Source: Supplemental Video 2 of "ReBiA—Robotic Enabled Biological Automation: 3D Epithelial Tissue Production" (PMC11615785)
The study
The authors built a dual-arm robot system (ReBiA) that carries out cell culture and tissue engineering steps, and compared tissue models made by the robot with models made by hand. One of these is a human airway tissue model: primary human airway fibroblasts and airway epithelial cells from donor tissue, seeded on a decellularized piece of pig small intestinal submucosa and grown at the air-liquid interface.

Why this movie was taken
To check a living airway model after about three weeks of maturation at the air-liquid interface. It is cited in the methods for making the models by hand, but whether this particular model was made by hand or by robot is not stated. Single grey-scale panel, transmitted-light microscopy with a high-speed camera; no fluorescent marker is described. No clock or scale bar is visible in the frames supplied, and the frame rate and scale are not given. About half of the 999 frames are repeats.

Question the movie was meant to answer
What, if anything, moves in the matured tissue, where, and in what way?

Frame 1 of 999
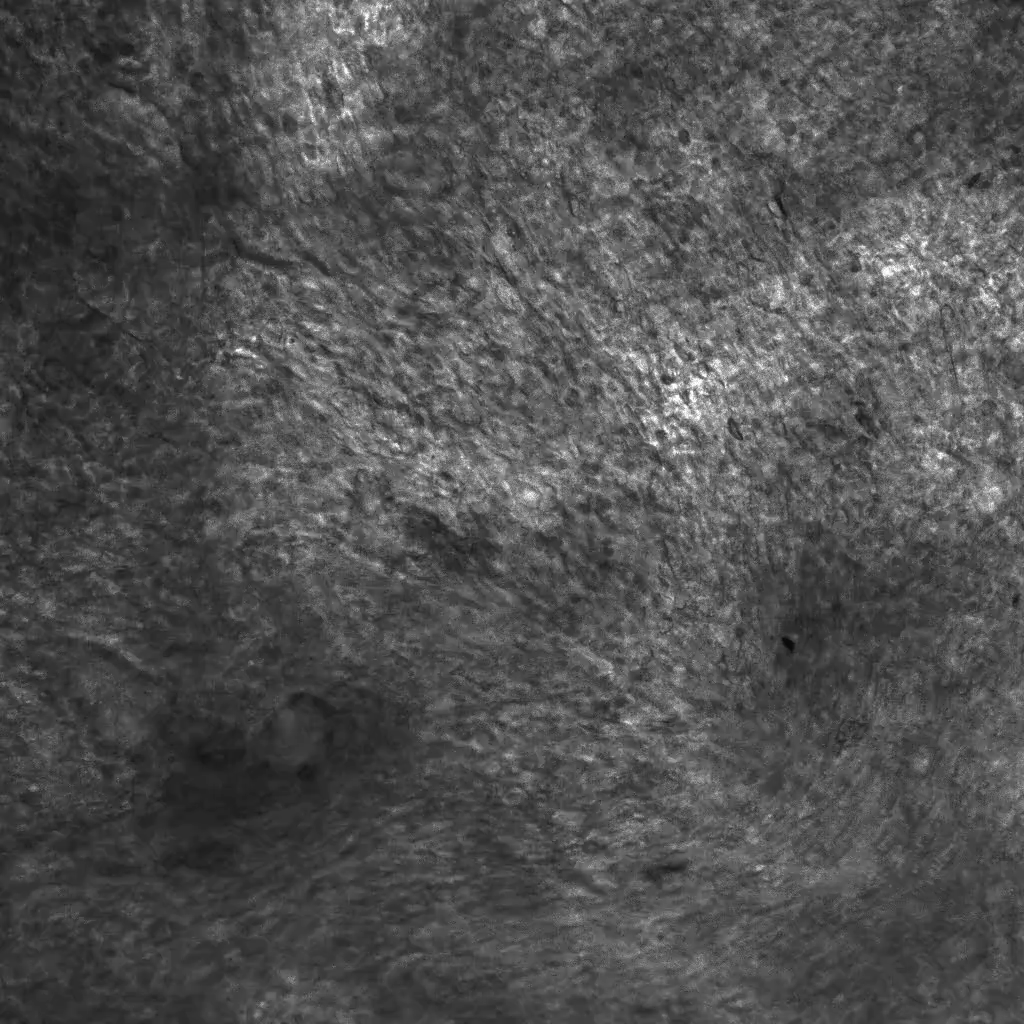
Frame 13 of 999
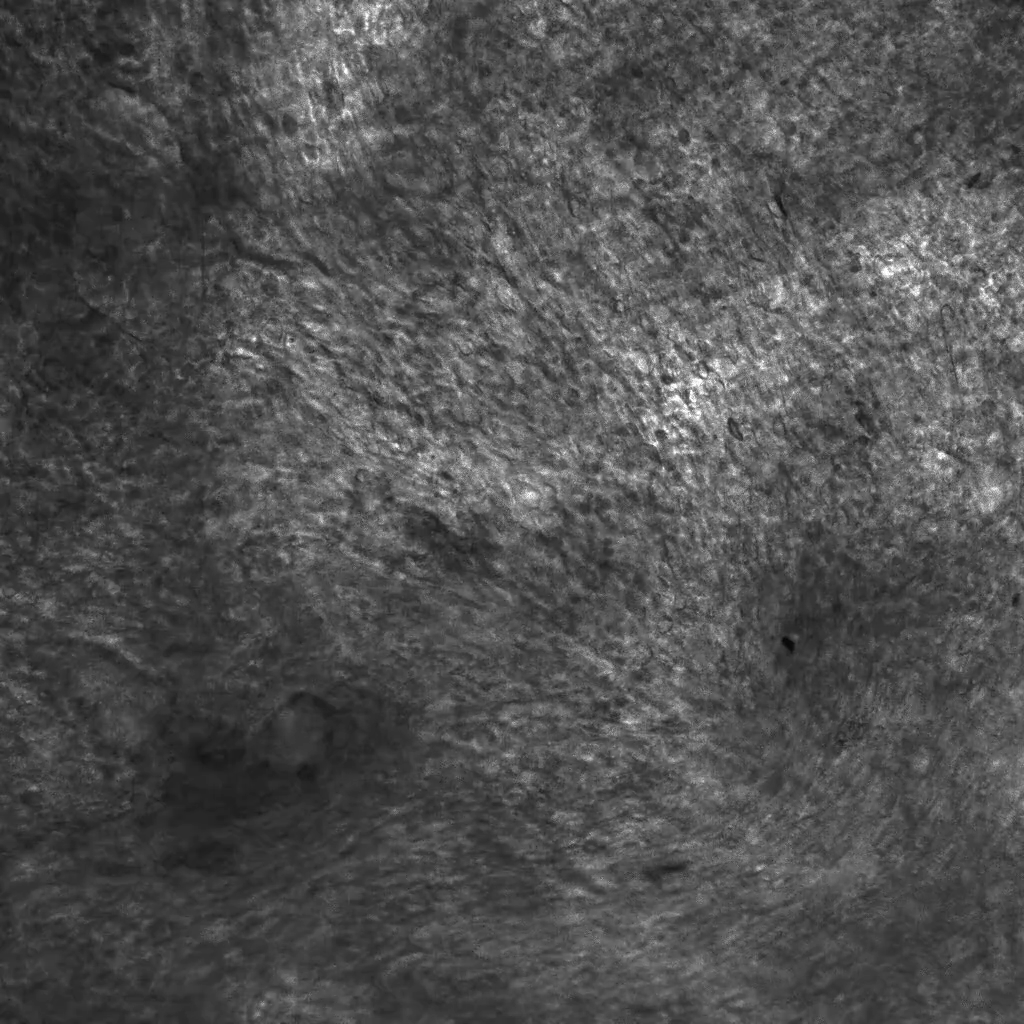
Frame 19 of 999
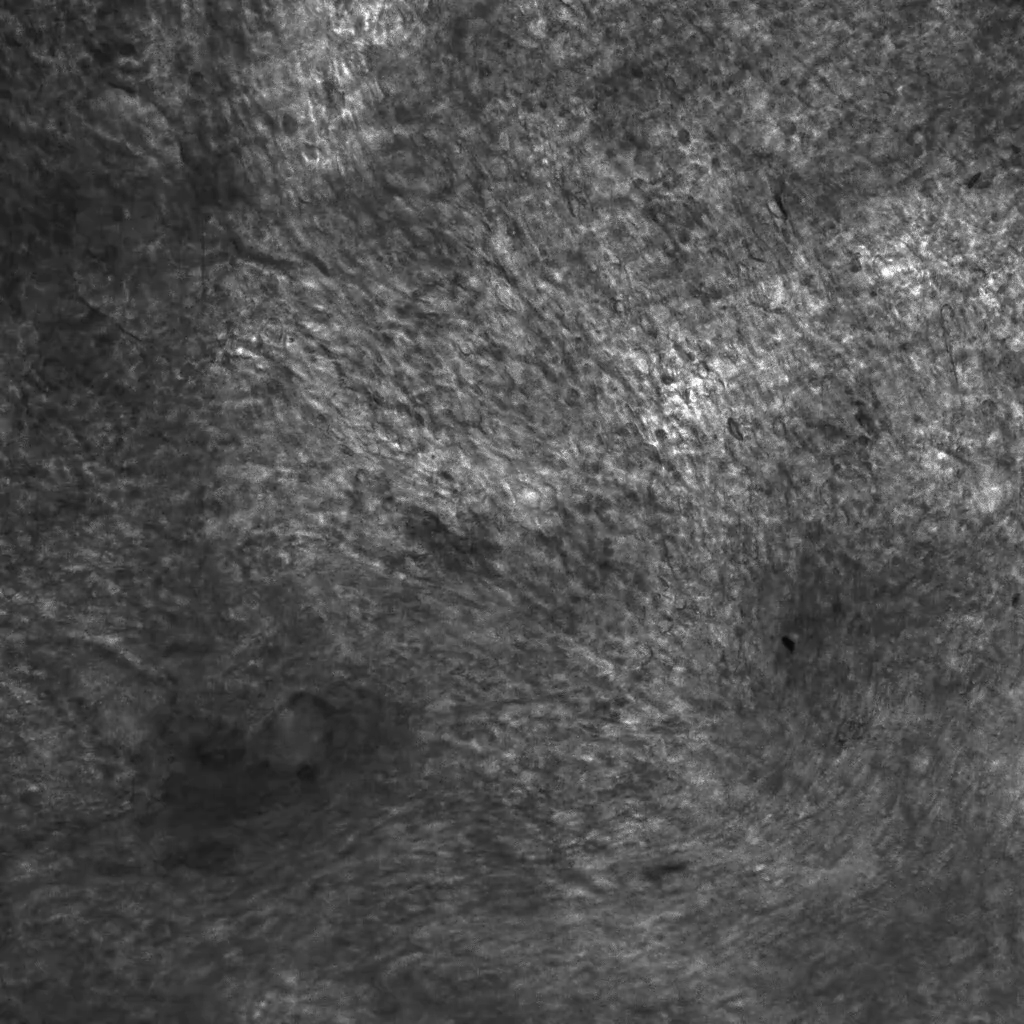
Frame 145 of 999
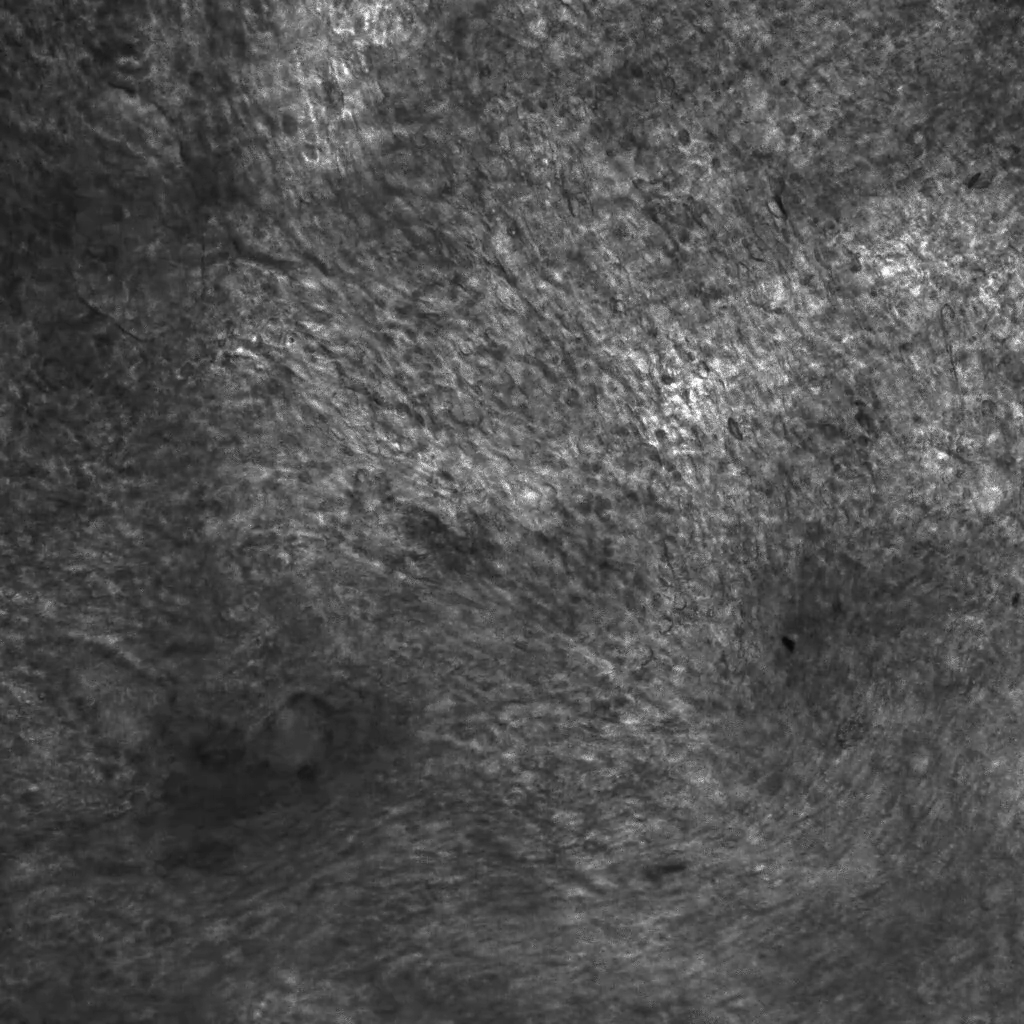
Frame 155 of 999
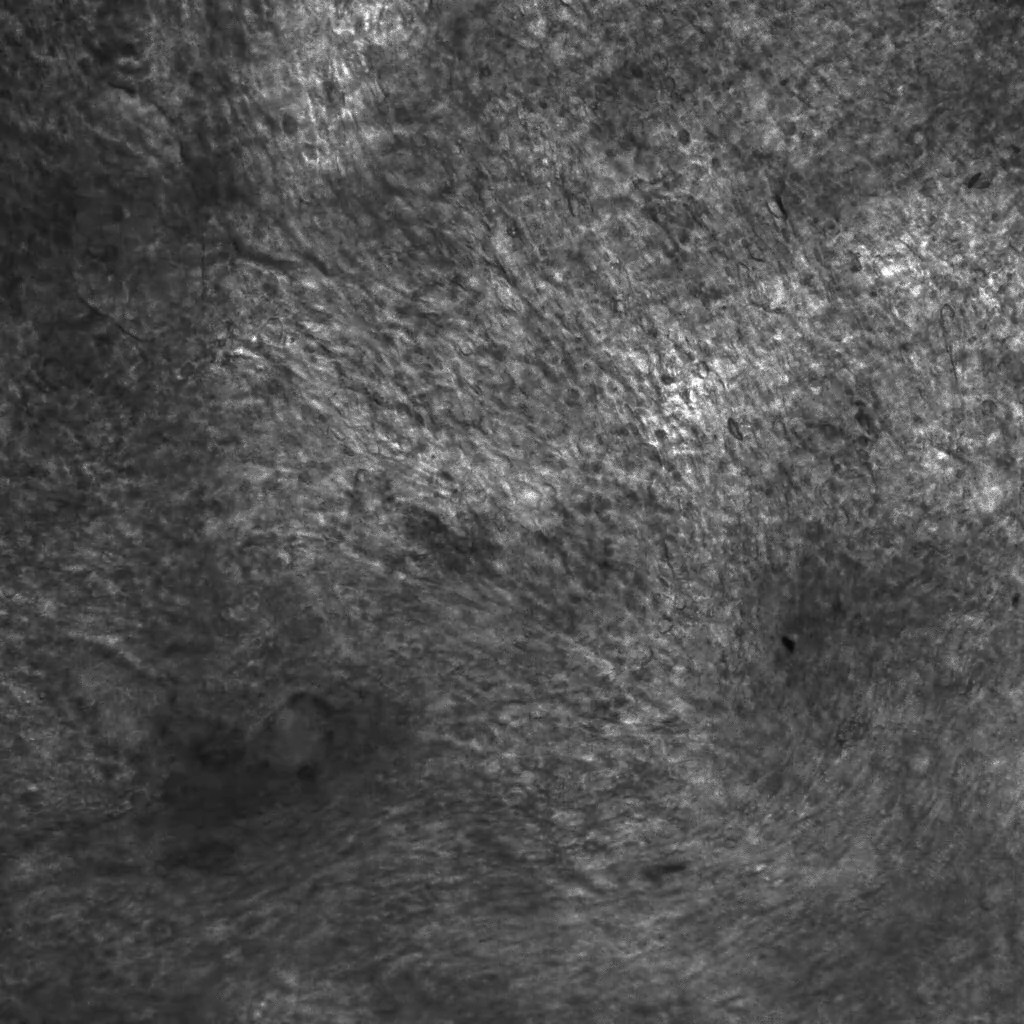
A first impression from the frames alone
The epithelium keeps several beat rates: neighbours similar, distant spots different, each stable. Measurements in the notes show a typical beat of about 37-40 frames, but the strongest spots range from about 25 to 52. Nearby spots have similar rates, distant ones differ, and each largely keeps its rate early and late. The contact sheets are too sparse to show this by eye. A single lamp flicker or stage vibration would give one rate. Inference: ciliated cells form local neighbourhoods that are coupled through fluid or junctions but not locked across the sheet, which could limit directed mucus transport. Local mucus load, cilium length or cell maturity could also set the rate. Caution: the extremes differ about twofold, so some fast spots may be a second harmonic, where light changes twice per ciliary cycle.

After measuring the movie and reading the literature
Airway cell patches keep their own beat rates
In one film of a lab-grown human airway lining, 796 of 834 small beating patches kept their rhythm within 5% from the first half to the second, and close patches were only slightly more alike than distant ones, a patchwork already described in other ciliated tissues.

The movie shows a living airway sheet whose surface shimmers with ciliary beating. The first reader claimed several beat rates, stable in time, similar between neighbours and different far apart, and read this as locally coupled neighbourhoods.

The test that coupling needs came out nearly null. Close patches look phase-locked more often than distant ones, but sliding one partner's record by 100 kept frames leaves almost all of that coherence: 25.5% of pairs at 8-12 px against 24.8% unshifted. Two steady patches with matching rates look locked anyway. Only a small excess, within 16 px, remains, and it could come from two parts of one cell. The test is blunt for very steady beaters, so coupling is neither shown nor excluded.

The rates themselves are real. Strong spots oscillate cleanly by eye. Grouping coherent pixels gave 834 patches with a median period of 34.5 file frames, 90% between 28 and 44; the reader's 25 and 52 are the tails. In 796 of 834 the two halves of the movie agree within 5%. The exceptions cluster among slow patches, where 25 of 31 agree and 6 show strong power at half their rate, so the slowest values are the least secure. Harmonics do not explain the spread: none of 834 has strong power at twice its rate, and none of 72 fast patches at half. Key-frames, repeats, drift and coding blocks are excluded.

The neighbour claim is true but weak. Pixel rates agree well only within about 8 px. Between separate patches the correlation is 0.43 at 8-12 px, 0.20 at 16-24 and 0.13 at 32-48; patches 12-24 px away explain 8% of the variance. Varying the cut-offs keeps this at 24-48 px between 0.08 and 0.23 while the patch count runs from 284 to 2,532. One detrended check at 20-40 px misses significance.

The simplest reading is a mosaic of ciliated cells, each at its own steady rate. That patches are cells is inferred, as there is no scale bar. Causes and effects on mucus transport are untested, and this is one field of one model.

The source paper uses the video only to show beating and mucus; the passages, airway figure and supplement examined give no rates. The only other cilia movie has isolated cells. The pattern is in print: stable frequency patches in zebrafish, cell-wise rates in human bronchial culture, and limited coordination length in human airway cultures. This is ordinary airway biology, soundly visible.

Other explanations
1. Coupled neighbourhoods sharing a rate (the reader's idea): about 10% as the main account. For: rate similarity beats permutation (Moran 0.23 within 20 px, p=0.004, after merging coherent patches); rate-matched pairs at 8-12 px are coherent in 90% (43 of 48) against 67% far away. Against: 79% of those near pairs' values survive the 0.6 cut-off after the time shift; neighbours explain 6-8% of variance. Two parts of one cell or shared scattered light could give the rest.
2. Shared surroundings (mucus, maturity, focus) setting a weak regional rate: likely minor contributor. For: correlation at 24-48 px is positive at all 8 settings tried, 0.08-0.23; pairs with coherence <0.4 still correlate 0.25 at 8-12 px and 0.08 at 32-48. Against: 0 in that group by 48-64 px; a smooth trend explains only 5%; detrended Moran at 20-40 px misses significance (p=0.058); optical overlap not excluded.
3. Harmonic confusion: under 3% for the spread as a whole (0 of 834 at twice the rate, 0 of 72 fast patches at half). Six of 31 slow patches do have strong power at half their rate, so some slow values may be low-frequency drift or noise.
4. Codec, key-frames, repeats, lamp flicker or stage vibration: under 3%.
5. Noise peaks: explain many very slow pixels in dark areas, not the 796 of 834 steady patches.

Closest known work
Nearest: PMC9940908 (opened), zebrafish nose and adult brain: heterogeneous beat frequency in patches, stable over time, single cells matching their patch, coherence lost at about 20-30 um. Same pattern; differs in tissue, known scale and cell labels.
PMC5799192 (opened), human bronchial air-liquid cultures: cilia beat at their own frequency, direction and phase; cilia on one cell share a frequency; frequency map cited; control mean 18.3 +/- 3.2 Hz. Same kind of tissue; its subject is mucus swirls, not rate similarity against distance.
PMC6467870 (opened), human airway air-liquid cultures: finite coordination length, cells do not beat uniformly, mucus lengthens coordination; different measure.
PMC10394421 (opened): per-pixel frequency maps and distributions of airway cultures; method paper.
PMC7242329 (opened): hydrodynamic alignment of beat direction; not rates.
Left as new: only the weak rate-against-distance curve in one field of this scaffold model, which is a detail.

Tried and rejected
Locking between neighbouring patches, which I first read from coherence alone: withdrawn after the time-shift surrogate. Patch extent as a cell size: withdrawn, as the minimum is built in. Spliced or looped clip: rejected. Key-frame or block origin: rejected. Harmonics as the source of the spread: rejected. Smooth field-wide gradient: 5% of variance. 32-px block spectra: blur the patches. Isolated-cell rates in Video 1: mostly unusable because cells drift and rotate.

